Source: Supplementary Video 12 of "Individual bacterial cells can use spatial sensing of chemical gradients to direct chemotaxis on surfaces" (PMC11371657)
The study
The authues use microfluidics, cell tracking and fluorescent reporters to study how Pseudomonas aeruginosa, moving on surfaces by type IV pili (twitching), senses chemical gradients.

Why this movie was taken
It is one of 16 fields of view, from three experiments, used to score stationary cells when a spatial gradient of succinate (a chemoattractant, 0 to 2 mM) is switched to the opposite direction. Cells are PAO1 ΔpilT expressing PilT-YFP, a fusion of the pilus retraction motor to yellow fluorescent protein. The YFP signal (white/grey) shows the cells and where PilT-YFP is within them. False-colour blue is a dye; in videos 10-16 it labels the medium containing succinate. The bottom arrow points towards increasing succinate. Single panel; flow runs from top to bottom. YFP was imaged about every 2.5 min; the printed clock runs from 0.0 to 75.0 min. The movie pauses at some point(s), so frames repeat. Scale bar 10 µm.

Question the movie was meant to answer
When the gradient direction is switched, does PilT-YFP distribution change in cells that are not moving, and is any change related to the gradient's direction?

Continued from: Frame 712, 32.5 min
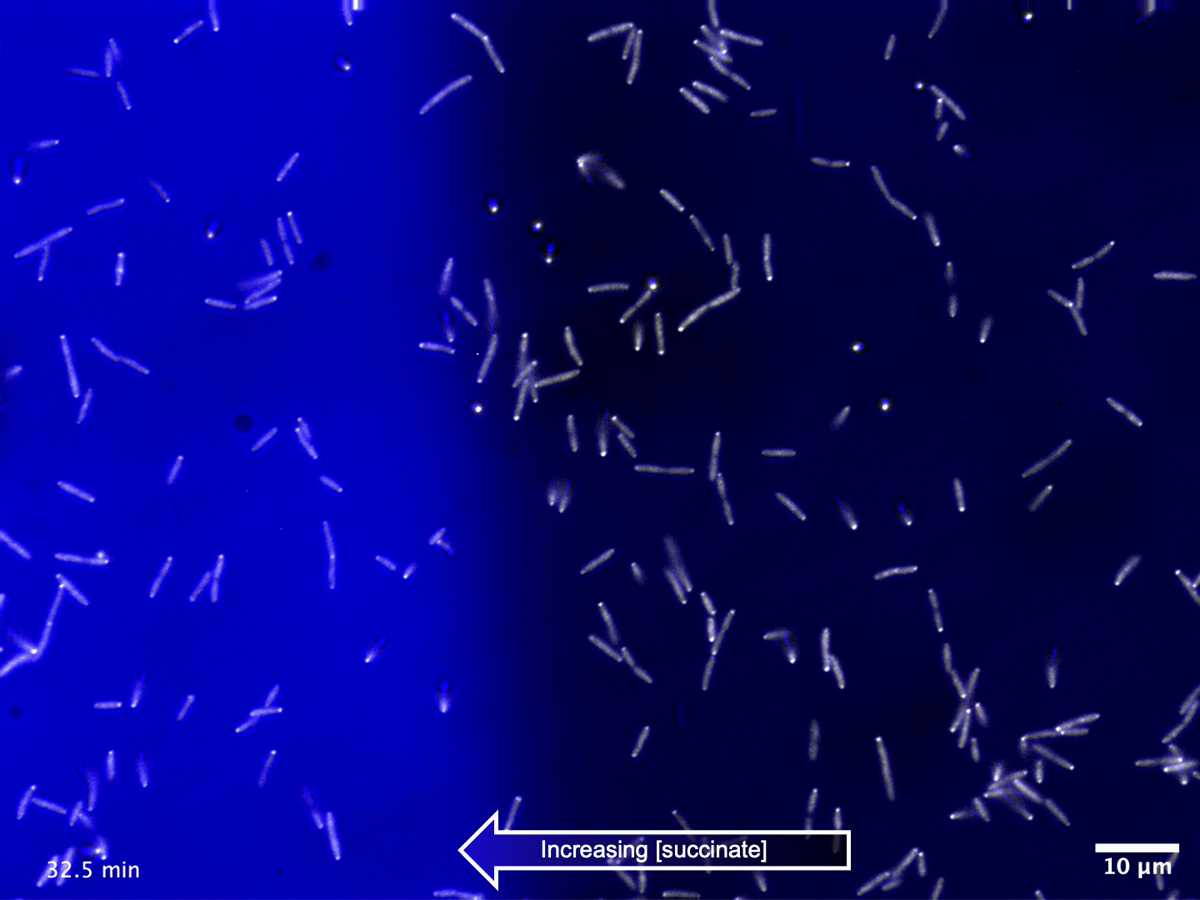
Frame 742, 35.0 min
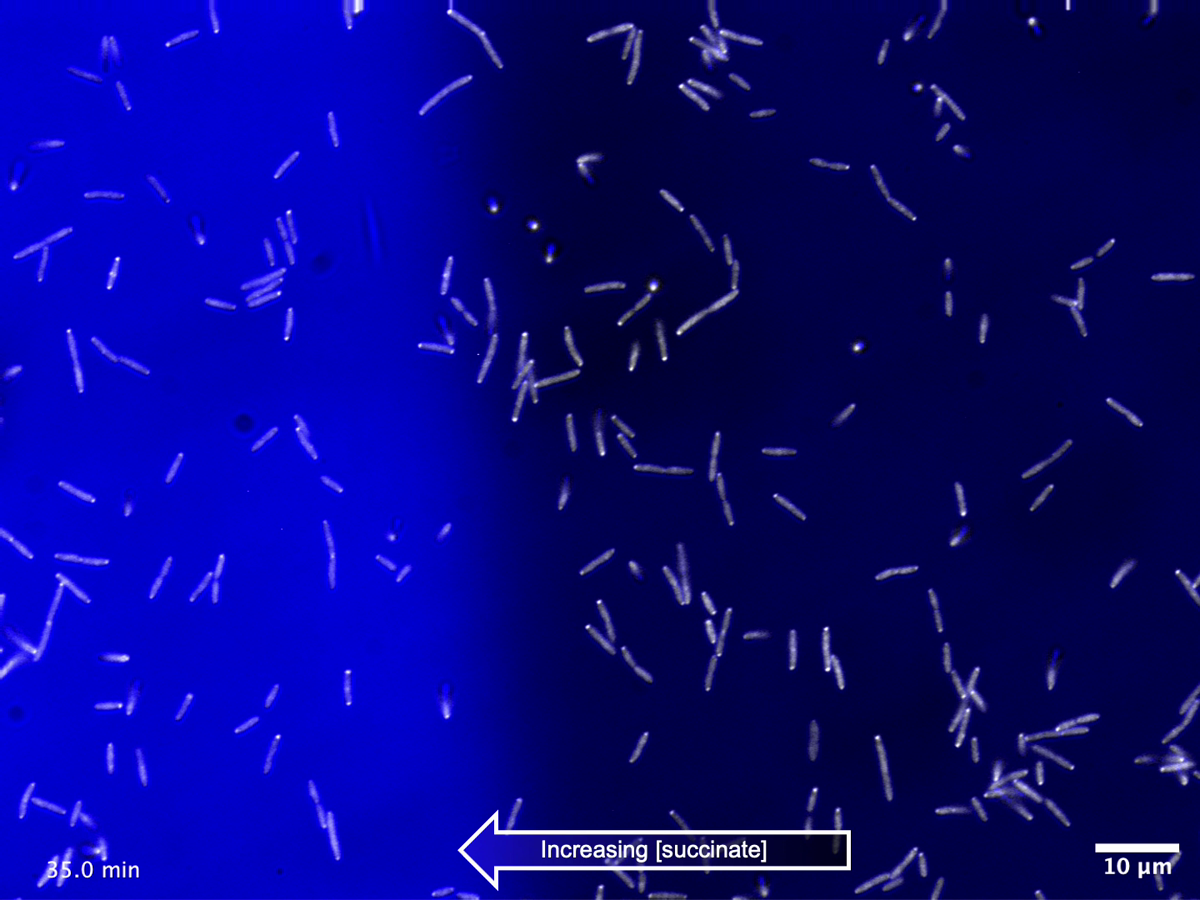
Repolarisation spreads to more of the marked bacteria about 10 minutes or more into the reversed gradient. Cell 12, flat, isolated and almost unmoved, switches within this one interval: at 32.5 min its pole facing away from succinate was about 1.7 times the brighter, and now the succinate-facing pole leads by about 1.4 times. Cell 3's succinate-facing spot strengthens to nearly twice the other, and cell 13, flat since the last exposure, becomes more than twice as bright at the pole facing upstream and up the gradient. PilT redistribution between poles is the simplest reading, since the cells lie flat, though a single interval still needs to persist.

Most other cells hold PilT where it was, including the near-horizontal rod beside the boundary, so the response belongs to a subset.

Turnover continues. Several rods and upright cells have left the succinate-poor side, probably by detachment, and one member of the blurred pair near the boundary is gone. Far into that side, a rod has separated into two short daughters, giving each a new pole. In the succinate, a horizontal rod loses a bright spot at one end, perhaps because an upright neighbour left.

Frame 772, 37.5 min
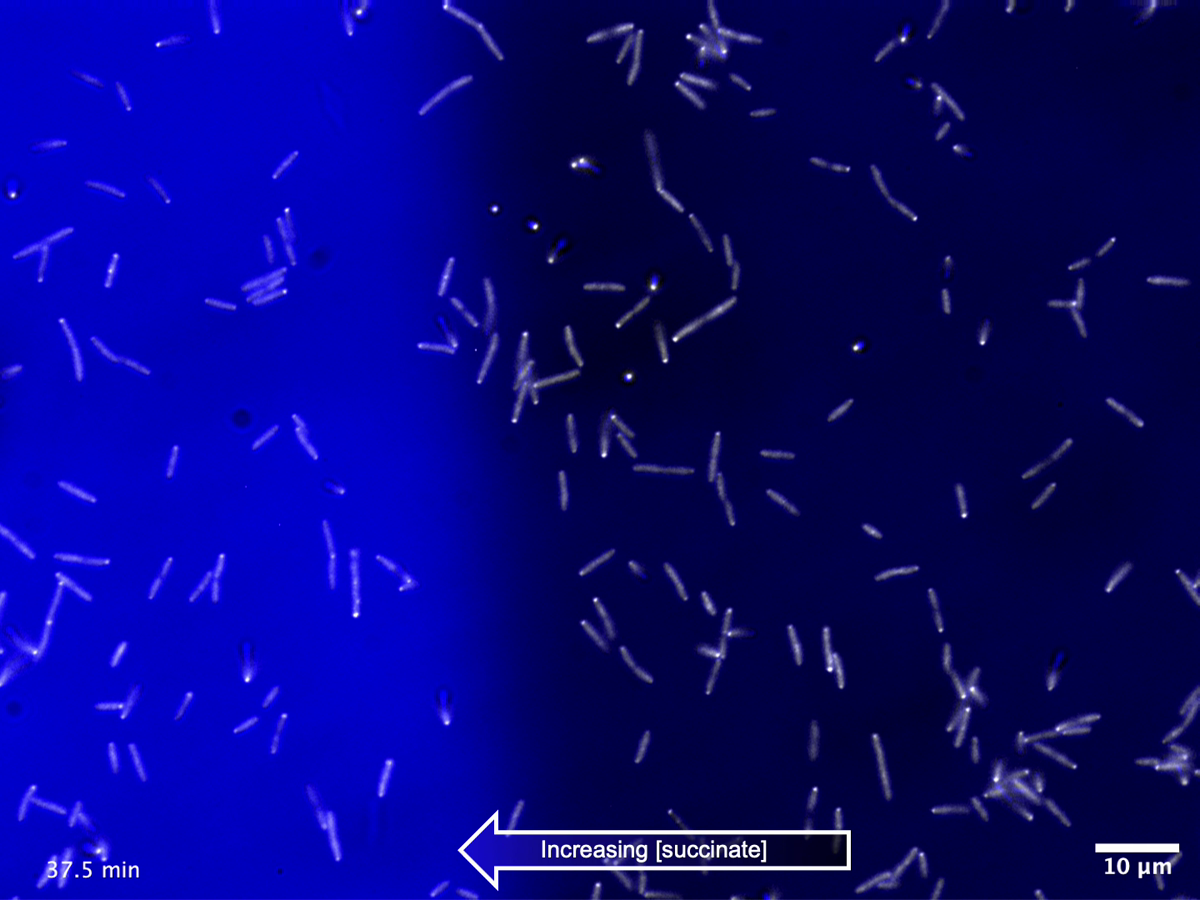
The marked bacteria that repolarised mostly keep their new balance, now at least 12.5 minutes into the reversed gradient. Cells 3, 4, 6 and 13 are all still brighter at the succinate-facing pole, cell 6 by about 1.7 times without having moved, so this is more than a flicker. Cell 12 has edged nearly 1 µm toward succinate in the direction of its newly brighter pole, though its spots are dim in this exposure and the asymmetry is slight. Unmarked cells show no shared accumulation: the near-horizontal rod's spot facing succinate even looks fainter, possibly from slight tilt.

Cell 9, a long oblique rod, also edges less than 1 µm toward succinate with a bright spot at its leading pole; pilus pulling could do this, but so could a shift around an anchor.

Attachment still changes faster. A tilted rod near the boundary now lies flat, a short rod above it gives way to an upright cell, and one of a V-shaped pair is gone. In the succinate, a long rod with a bright downstream pole appears, so its polarity probably predates its arrival. Small cells now cross a long rod farther out, adding spots that could be mistaken for relocated PilT.

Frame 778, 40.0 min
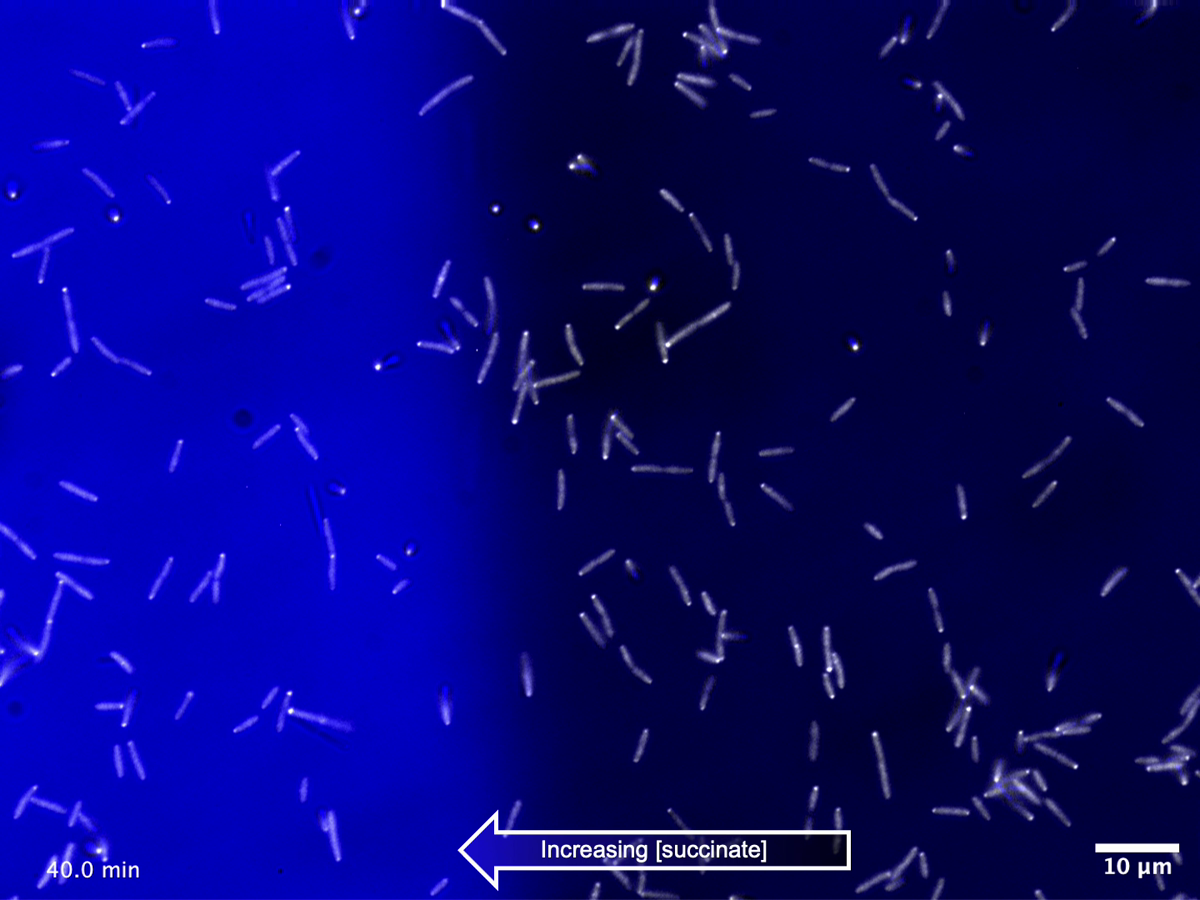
PilT-YFP redistribution is now followed by twitching. Cell 12's succinate-facing pole is about 2.4 times the brighter at 15 minutes or more after reversal, confirming its switch, and the cell has advanced about 2 µm since 32.5 min in that direction, up the gradient and against the flow. It repolarised before it moved appreciably, so movement did not cause its switch, and flow cannot have carried it.

Cell 9 advances nearly another micrometre toward succinate, bright pole leading, until it touches a neighbour. Cells 3 and 4 lie side by side with bright poles facing succinate, cell 4 having slid about 5 µm that way since the reversal. Cell 6 stays put and keeps its bias, while most unmarked cells keep their former arrangement.

Farther into succinate-poor medium, the long rod crossed by small cells has separated, leaving a short daughter apart from the upper one, so division again changes which poles can be compared. Surface residence is often brief: the long rod that had just appeared in succinate is already gone, several upright cells have left the succinate-poor side, and new tilted cells have arrived in or near the succinate, probably by detachment and landing.

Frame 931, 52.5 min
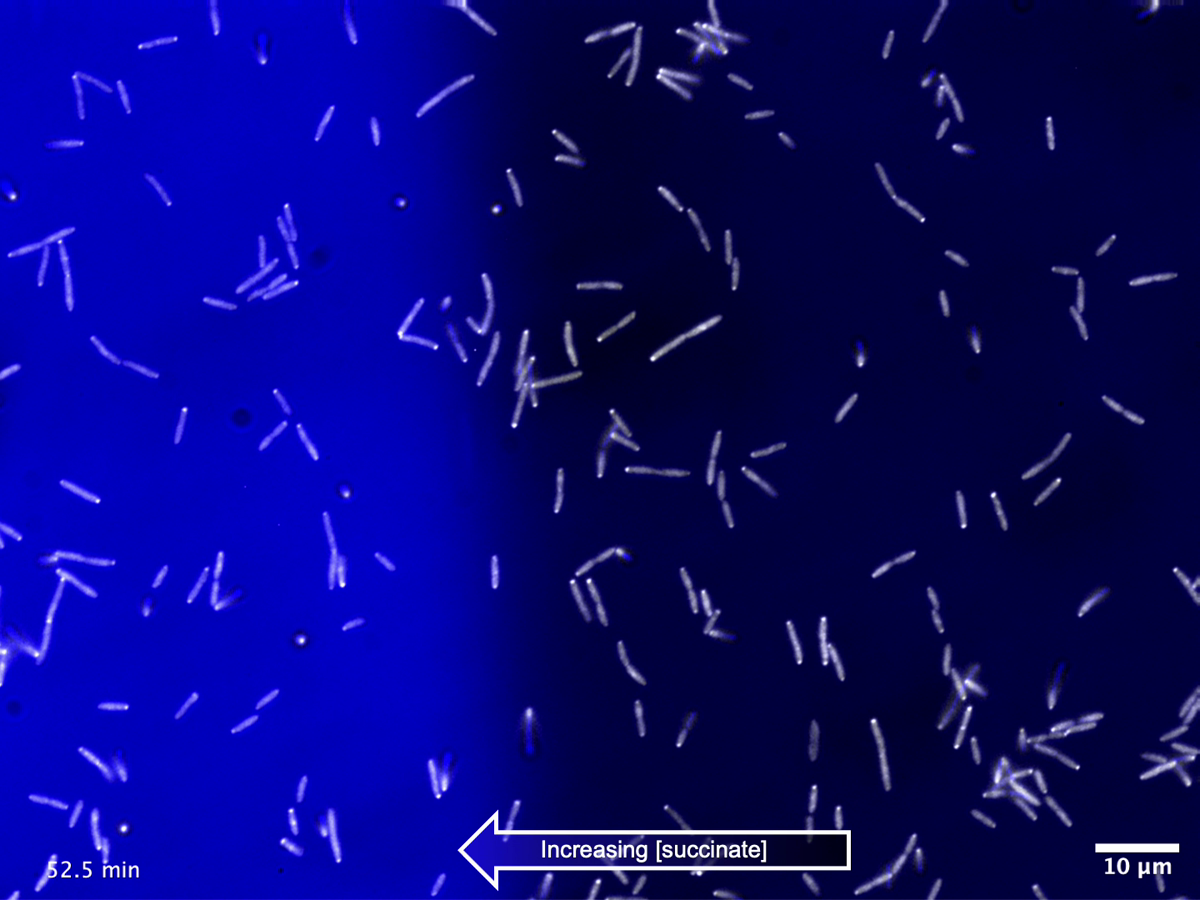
Several of the repolarised bacteria are now clearly twitching up the new gradient. Cell 12 advances about 3 µm toward succinate and upstream, and cells 3 and 4 creep about 2 µm toward succinate with their bright poles touching. Cells 8 and 9 each move about 2.5 µm toward succinate and with the flow, bright poles leading. Cell 5, having changed poles while still, moves about 2 µm until it meets a rod just inside the succinate that has itself advanced several micrometres; they touch at bright poles.

Cell 13 slides about 4 µm beside its neighbour, mostly upstream and only slightly toward succinate, with its newly brighter pole in front. Movement against the flow by cells 12 and 13 argues for pilus retraction, whereas flow could have helped cells 8 and 9.

Cell 6 remains stationary at the boundary, now at least 27.5 minutes past reversal, and its succinate-facing pole is still about 1.4 times the brighter. Other cells in the boundary cluster largely keep their polar spots. The near-horizontal rod's succinate-facing spot is distinct, so its earlier fading was probably tilt or focus. Spots look brighter fieldwide, more likely an imaging change than shared PilT recruitment.

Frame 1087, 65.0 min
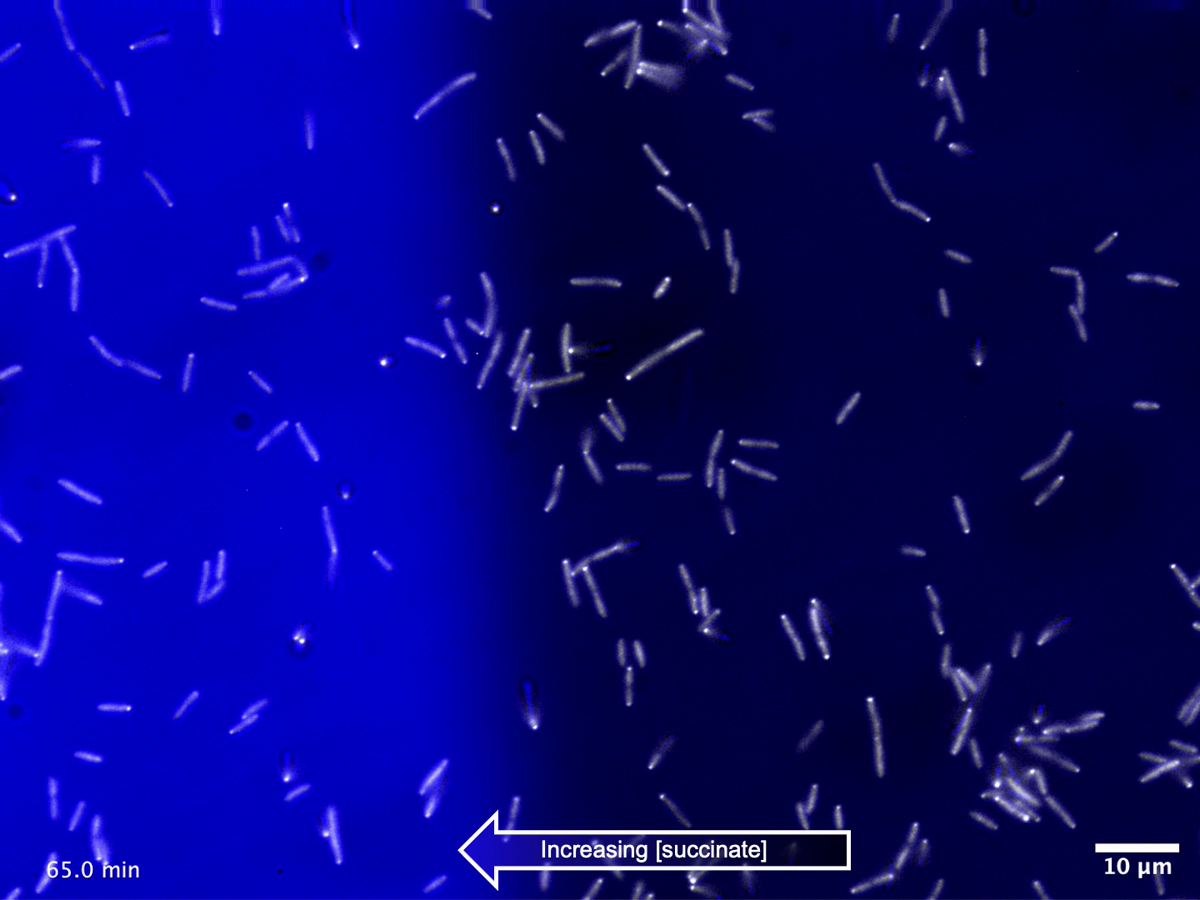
Twitching up the gradient, cell contact and division dominate about 40 minutes or more after reversal. Cell 9 advances steadily by about 3.5 µm toward succinate and downstream, bright pole leading; such sustained axial motion strengthens the case for twitching. Cell 8 also creeps up the gradient, reaching another rod by 62.5 min, then appears to lift its trailing end, leaving a bright contact that could be mistaken for PilT gathering at that rod's side. Cells 3 and 4 creep on toward succinate side by side, their trailing ends lifting.

Polarity is not fixed once set. Cell 12's trailing pole becomes about 2.4 times the brighter by 57.5 min and the cell slips back about 1 µm; by 62.5 min the succinate-facing pole leads again and the cell resumes its advance, as if it corrected a reversal. Cell 6 stays in place with its succinate-facing pole about 1.5 to 2 times the brighter.

Flow cannot explain everything: one of the paired rods near the boundary moves about 2 µm upstream and a short rod farther down about 3–4 µm. The near-horizontal rod separates into two daughters by 57.5 min, ending its use as a polarity reference. A bent, constricted rod likewise becomes two short cells lying side by side.

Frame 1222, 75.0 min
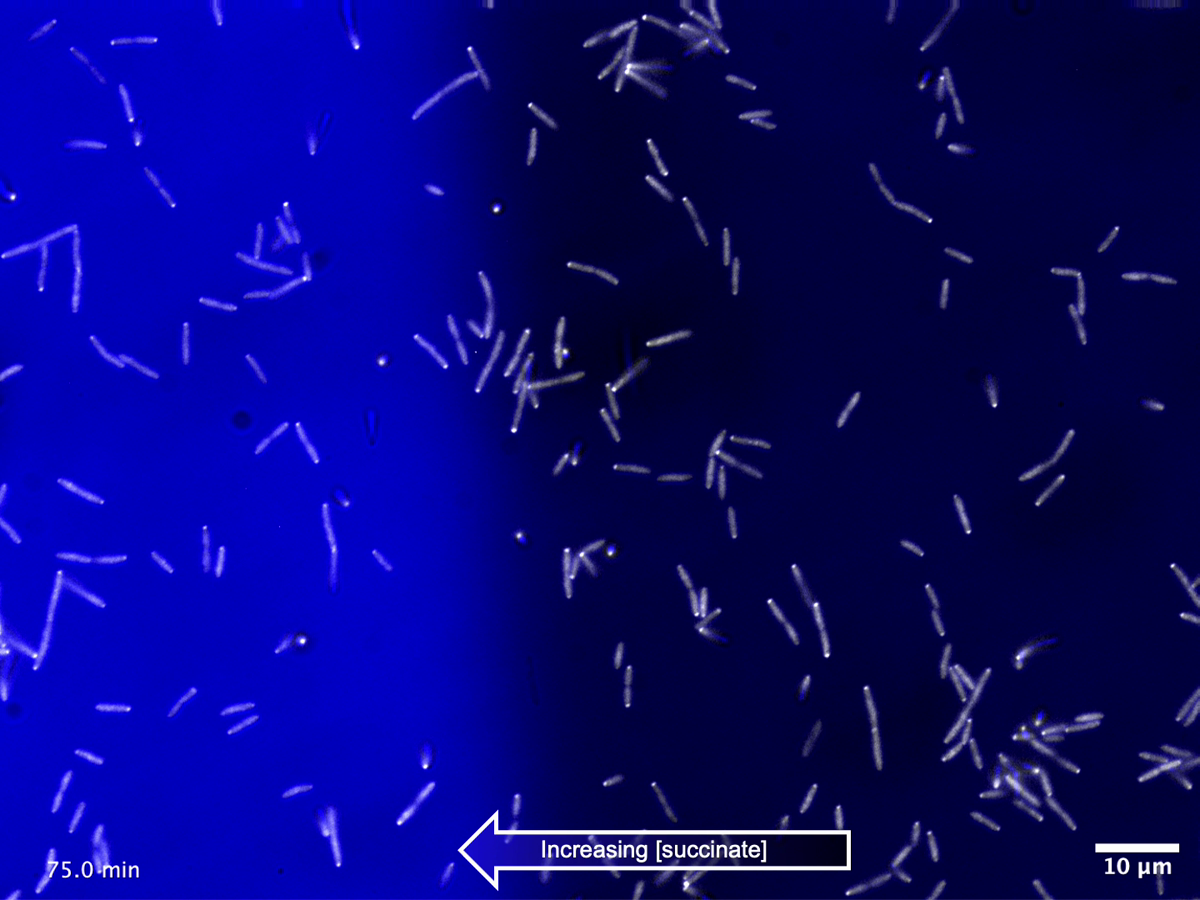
Growth, division and twitching continue to the end of the movie, about 50 minutes after reversal. Cell 9 divides by 70 min; its leading daughter, bright PilT-YFP pole in front, advances another 2–3 µm toward succinate and downstream until it touches other rods, while the trailing daughter stays behind. Cell 12, again brighter at its succinate-facing pole, moves about 2 µm up the gradient until that pole touches a neighbour.

Against the flow, one of two overlapping rods slides steadily upstream by about 4 µm along its partner, bright upstream pole leading, so retracting pili are the likeliest cause. A long rod nearby also creeps upstream behind its bright pole, as it did before the reversal, so not all polarity follows succinate. It gains a faint mid-length spot, probably a forming division site rather than exchange between poles.

Cell 6 has not left its place at the boundary and ends with its succinate-facing pole twice as bright as the other, a bias it has held for most of the 40 minutes since it appeared. Most unmarked cells show no comparable switch. Succinate direction therefore seems to redirect PilT in a subset of cells, not across the whole population.

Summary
*P. aeruginosa* twitches by extending polar pili and retracting them with PilT. Which pole's pili are active sets the direction of travel, and the Pil-Chp system regulates pilus activity (known from other work). From 0 to 22.5 min, under the original gradient, most attached cells kept PilT-YFP at one or both poles, with at most a modest bias toward the up-gradient pole. Some were already twitching: one tilted cell travelled about 18 µm upstream, bright pole leading. At 22.5 min the authors marked 16 cells: 11 initially bipolar, 3 nonpolar and 2 unipolar.

By 25.0 min succinate lay on the opposite side. Between 30 and 35 min several marked cells (3, 4, 5, 6, 7, 12 and 13) became brighter at the pole facing the new succinate side, while most unmarked cells showed no clear switch. From about 30 to 75 min many of the marked cells crept up the new gradient, bright pole leading, some of them against the flow. Cells divided, tilted, pivoted, left and arrived throughout.

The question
Yes, for a subset of cells. Cell 6 stayed fixed at the boundary: its poles stayed within about 1.4-fold of each other before the reversal, favouring either end, but by 32.5 min the succinate-facing pole was nearly twice the brighter, a bias it largely kept to 75 min. Cell 12 switched between 32.5 and 35.0 min while almost still, and only then advanced. Cell 5 also switched before moving, although it had flickered between poles earlier. The authors scored 14 of 16 marked cells "correct"; chance would give about eight if directions were random and cells independent. "Correct" cells include cell 5, whose succinate rose, and cells 12 and 15, whose succinate fell, which hints at sensing the gradient's direction rather than only change over time.

Across all flat, isolated rods, the average balance shifted slightly toward the new succinate side, but too weakly to be sure in one field. A control with flow and dye switched but no gradient reversal would show how often cells repolarise spontaneously.

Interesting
Cell 12 briefly brightened at its trailing pole at about 57.5 min, slipped back about 1 µm, then brightened in front and advanced again. Twitching cells are known to reverse when succinate falls and resume climbing (PMC12632253). I am confident of the sequence, less so that sensing caused it. Faster imaging of PilT-YFP with labelled pili would show whether PilT moves before each reversal.

Upstream twitching began before the reversal and, in one long rod, kept the same bright pole after it. Flow itself may therefore orient some cells and compete with succinate. The movement is clear; the cause is a guess. Varying flow speed without succinate would test it.

Division and tilt both mimic polarity change. Daughters gain new poles, one long rod gained a mid-length spot by 75 min, and cell 13's one-sided look largely vanished when it first lay flat. Imaging PilT-YFP with a division marker such as FtsZ, in cells held flat, would separate these from true relocation.

